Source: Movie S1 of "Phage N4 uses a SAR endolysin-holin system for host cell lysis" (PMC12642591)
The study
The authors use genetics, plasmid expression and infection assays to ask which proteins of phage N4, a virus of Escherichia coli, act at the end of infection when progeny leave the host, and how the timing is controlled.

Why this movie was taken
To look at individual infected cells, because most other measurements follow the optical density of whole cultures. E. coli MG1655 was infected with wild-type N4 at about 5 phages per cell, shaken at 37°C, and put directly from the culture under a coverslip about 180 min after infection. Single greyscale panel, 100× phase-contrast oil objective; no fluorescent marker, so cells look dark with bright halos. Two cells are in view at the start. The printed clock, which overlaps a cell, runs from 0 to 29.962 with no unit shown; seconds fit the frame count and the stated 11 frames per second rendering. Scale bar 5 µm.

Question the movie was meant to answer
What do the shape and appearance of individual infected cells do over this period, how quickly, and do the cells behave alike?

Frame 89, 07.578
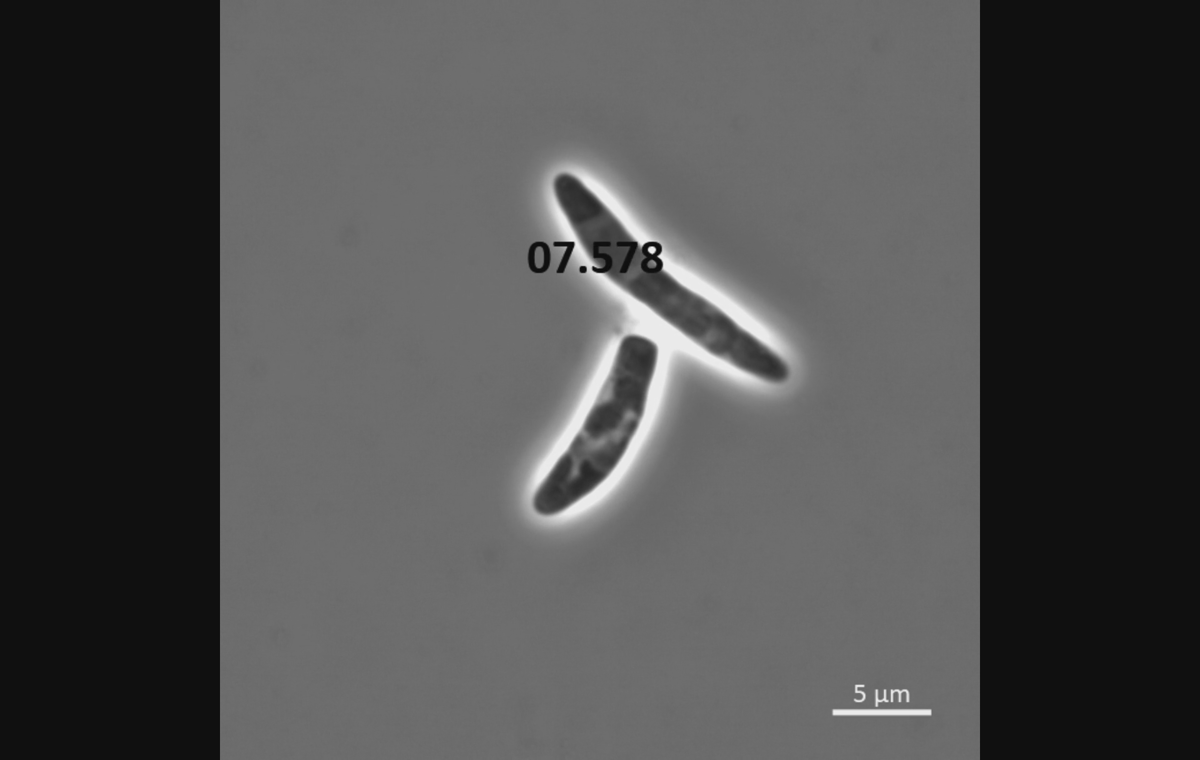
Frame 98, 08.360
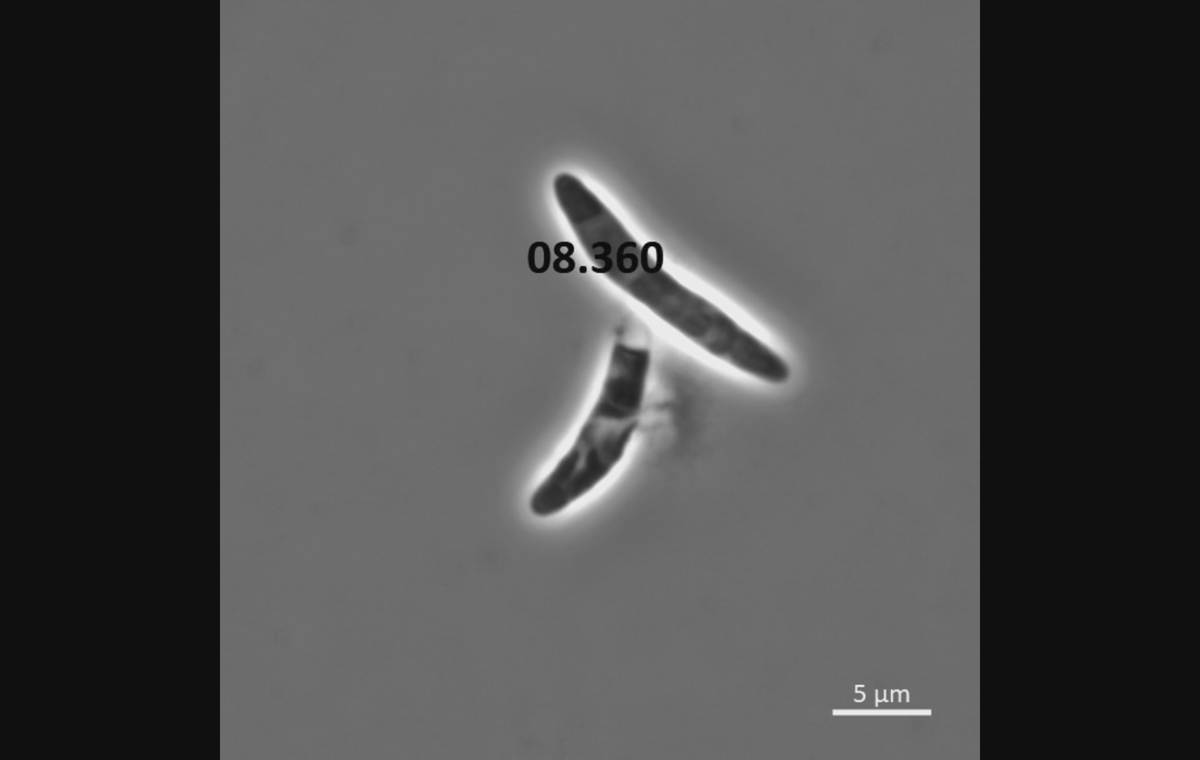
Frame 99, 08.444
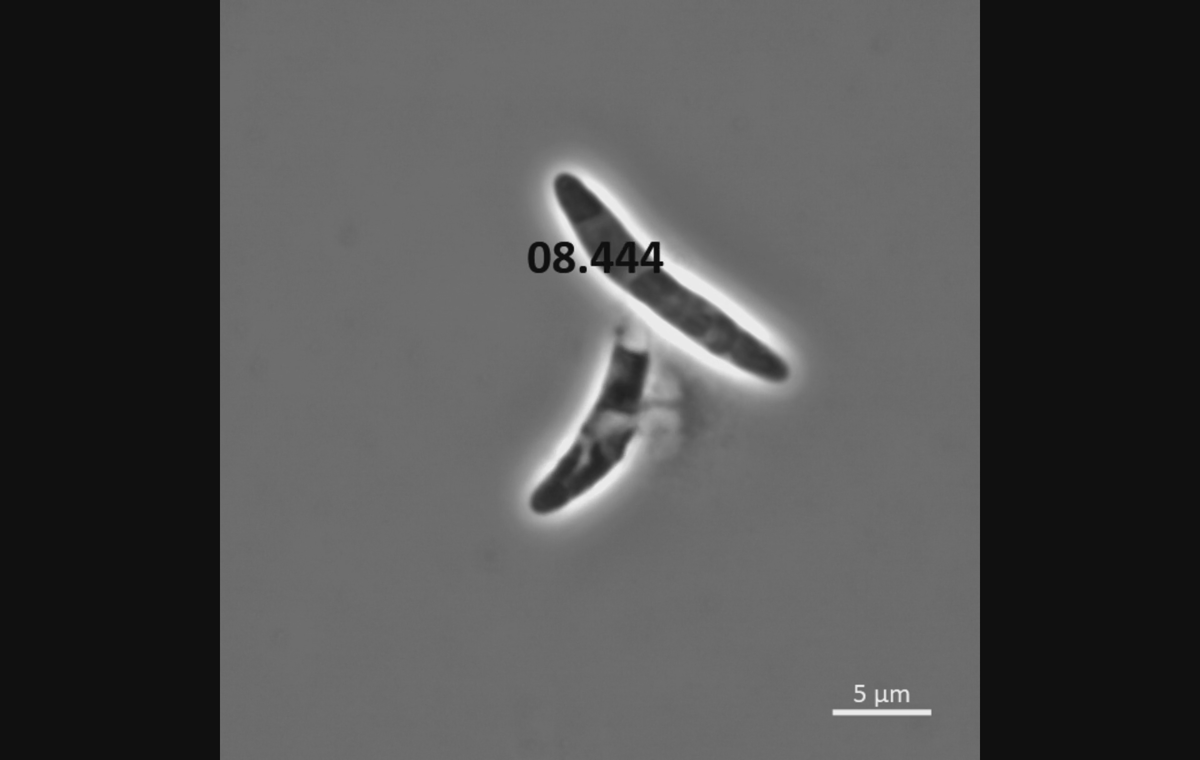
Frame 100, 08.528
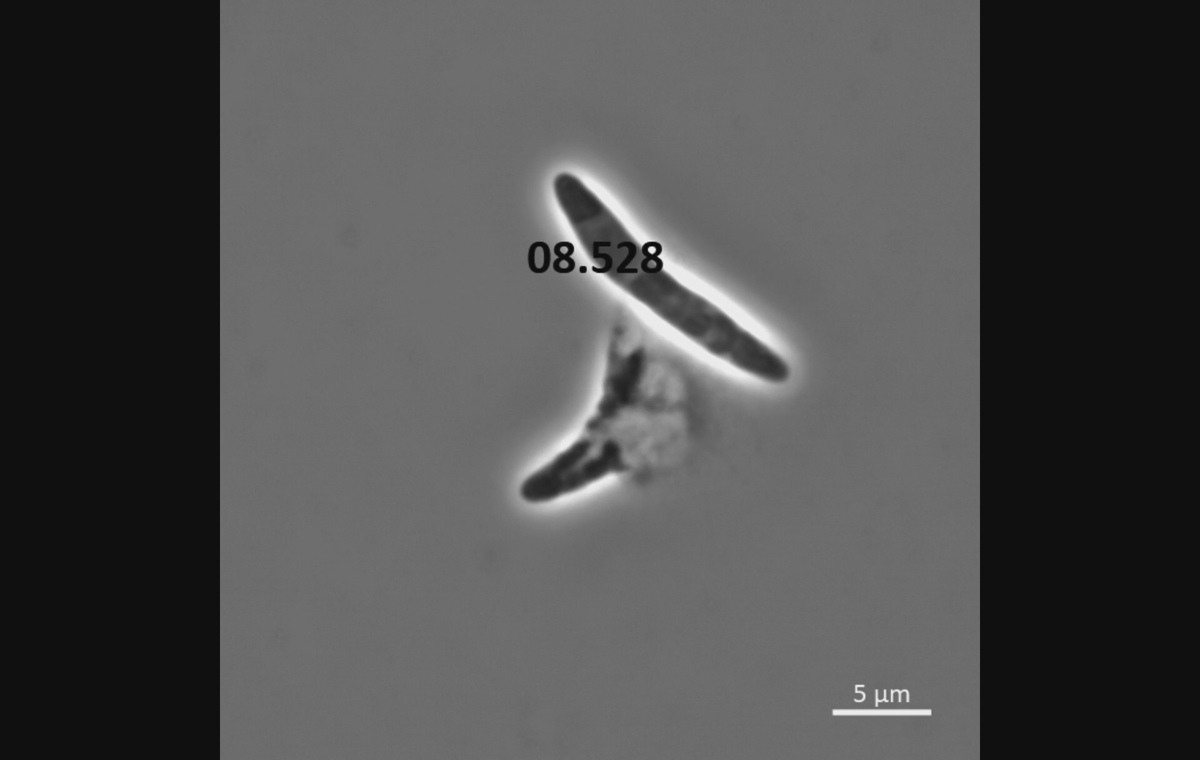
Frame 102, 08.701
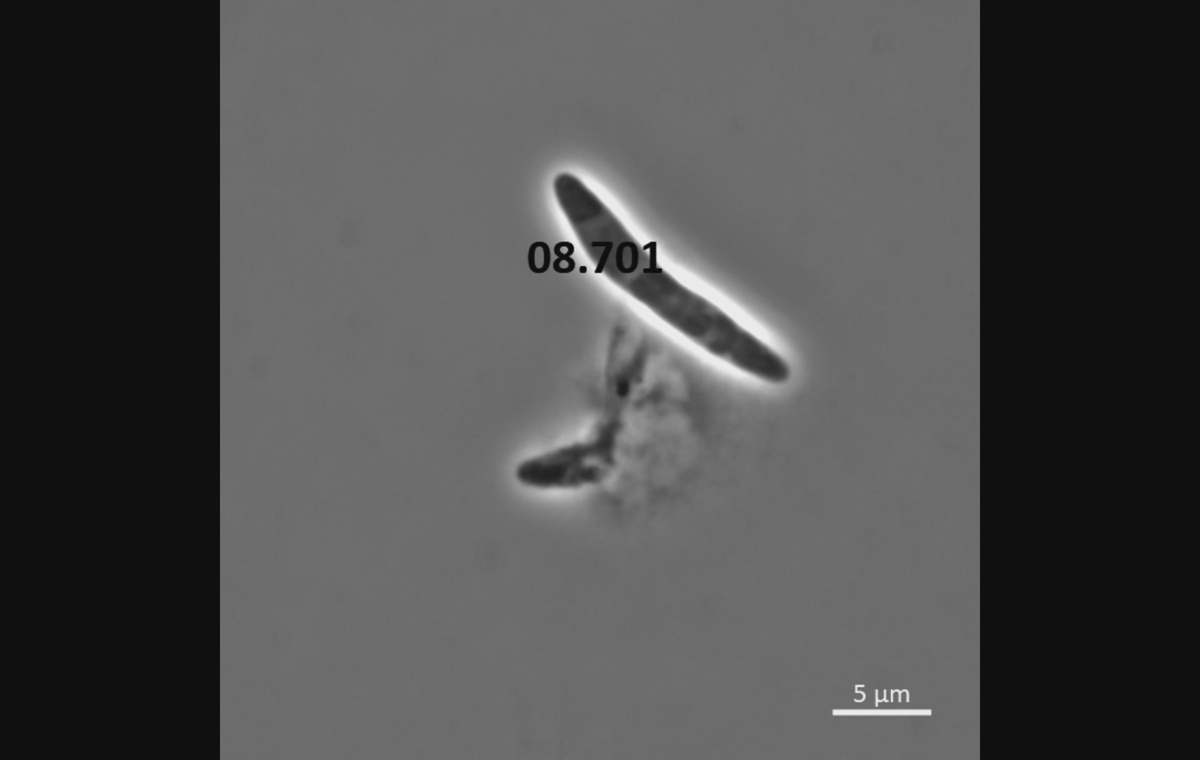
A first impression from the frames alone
The retreating contents have a flat front, not a domed one, so the cap may hold fluid at about the same pressure as the dense body. Seen: the pole starts rounded, the dense front is blunt by frames 60-70 and almost square across the cell by frame 89, and at frames 98-99 it is flat or slightly hollow against the pale cap, whose outline persists. Established: a pressurised, membrane-bounded body facing a lower-pressure space should bulge toward it. Inference: there is probably little pressure difference across this front, even though the side wall then ejects material forcefully. Either the cap and dense body share one pressurised compartment, with a gel-like content separating from clear fluid (syneresis), or the inner membrane has already become permeable and the jet is driven by gel swelling or wall recoil. Both differ from simple inner-membrane retraction under turgor. The notes give the order of events but do not use the front's shape.

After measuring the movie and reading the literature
Dying infected bacterium's retreating contents flatten before bursting
In both of the two phage-infected bacteria seen to burst, the dense contents pulled back from one end with a front that went from domed to nearly flat over a few seconds; this fits a bare membrane holding little pressure, but no pressure or membrane state was measured.

No test here shows what fills the empty cap, whether the inner membrane is intact, or what any pressure is; those need labels and a potential dye. What can be tested is shape, in two lysing cells.

Late in N4 infection the curved cell draws its dense contents from one pole and bursts through its side about four seconds later. The first reader called the retreating front flat, and inferred similar pressure in cap and body.

The flattening is real, in 2 of 2 lysing cells. In the main movie the resting pole is steadily domed (curvature x half-width 1.69, SD 0.03), then 0.77 at frames 60-70, 0.52 at 85-89 and 0.35 at 93-95. Blurred test shapes give 1.05 for a hemisphere, 0.61 for a half-height dome and 0.01 for a flat end. The second cell goes 1.29, 0.95, 0.49, 0.26, then -0.36 just before its gross burst. The opposite pole stays domed in both cells, as does the neighbour's measurable pole, so optics alone do not flatten poles.

The timing counts against the stronger wording. In the main movie the side opens between frames 95 and 96, and frame 95 is still a shallow dome. The flat and hollow frames come at or after opening, when venting alone could explain them. In movie 2 the order is unsettled.

Mid-cell widens by about a quarter in both cells, suggesting that contents move into a middle whose wall is giving way. Dense area is nearly kept, but falls 2-5% from its peak, and the crude volume estimate rises. Volume conservation is therefore not shown, and partial squeezing-out of fluid is not excluded.

A small pressure drop at the front is likely but hardly discriminating. Membranes cannot carry turgor, and the periplasm is already argued to be isoosmotic with the cytoplasm; by a textbook-tension estimate, even a fully domed bare membrane would hold only about 20 kPa. The reader's contrast with retraction under turgor opposes a weak alternative. Prior membrane permeabilisation can be neither shown nor excluded.

The source paper says that cells contract from the poles, and Fig. 1A pictures the straight front without remark. The nearest opened work, on lambda, reports shortening with widening and plasmolysis-like, cup-shaped membrane depressions, often polar. What remains new is a curvature time course with control poles in two cells: a detail of a known kind of event.

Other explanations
1. Syneresis (one pressurised compartment; gel expels clear fluid). For: pale pockets already inside both cells at rest, and the 2-5% fall of dense area from its peak. Against: that loss (0.5-0.8 um2) is smaller than the cap, roughly 2 um2 by withdrawal x width (inference). Partial syneresis is not excluded. About 15%.
2. Inner membrane already permeable (pinholin), turgor lost, burst driven by gel swelling or wall recoil. For: N4 encodes a pinholin; dome declines over seconds. Against: mid-cell still widens, so something pushes outward or rounds up. Needs a potential dye; may be part of the best explanation. About 17%.
3. Inner-membrane retraction under full turgor with a low-pressure cap. Against: a bare membrane could not hold it (established), and the front flattens. About 3%.
4. Optics. The main halo is clipped at 234 and a pale lens behind a dark rim at frames 89-97 may mean a dished or tilted front. Against as cause of the trend: movie 2's front shows it in a grey, unclipped halo; 3 control poles stay domed. About 5% that the flatness is mainly optical.

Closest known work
Nearest: PMC10865782 (opened), phage lambda. With a secreted endolysin the long axis contracts while the short axis expands; holin rafts coincide with plasmolysis-bay-like phase-light spots and cup-shaped membrane depressions, often polar. Same: inner-membrane withdrawal and rounding before lysis. Left as new: only the time course of front curvature, with opposite-pole controls, in two N4-infected cells.
PMC8141598 (opened): membrane cannot carry turgor, periplasm isoosmotic, polar plasmolysis spaces in E. coli. Same physics, no phage lysis.
PMC9239132 (opened): phage Mu, slight rounding due to SAR endolysin before explosive lysis; no front shape in the passages read.
PMC12642591 (source, opened): pole contraction reported, front shape pictured but not discussed.
PMC8386018 (opened): polar plasmolysis in mutant E. coli, different cause.
PMC12852941 (opened): no matching passage.

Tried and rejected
No repeated frames and constant background in main. First dense-body segmentation merged with the neighbour in main and lost pale regions in movie 2; redone, where the main frame-1 mask clips the tip and the highest main threshold still merges, so it is ignored. Opposite-pole run crashed, repeated. Neighbour's lower-right pole never measurable; upper-left pole used instead. Registration to tell pole-wall retraction from a shift of the whole cell end gave near-zero or erratic values and is not used, so how the opposite poles moved is undetermined. Movie-2 curvature before frame 46 is unstable at low thresholds. Whether movie 2's hollow frame 60 precedes opening is unsettled: the largest local change is 62 at 59-60 against 57 just before and 150 at 60-61, but the top edge already changes.

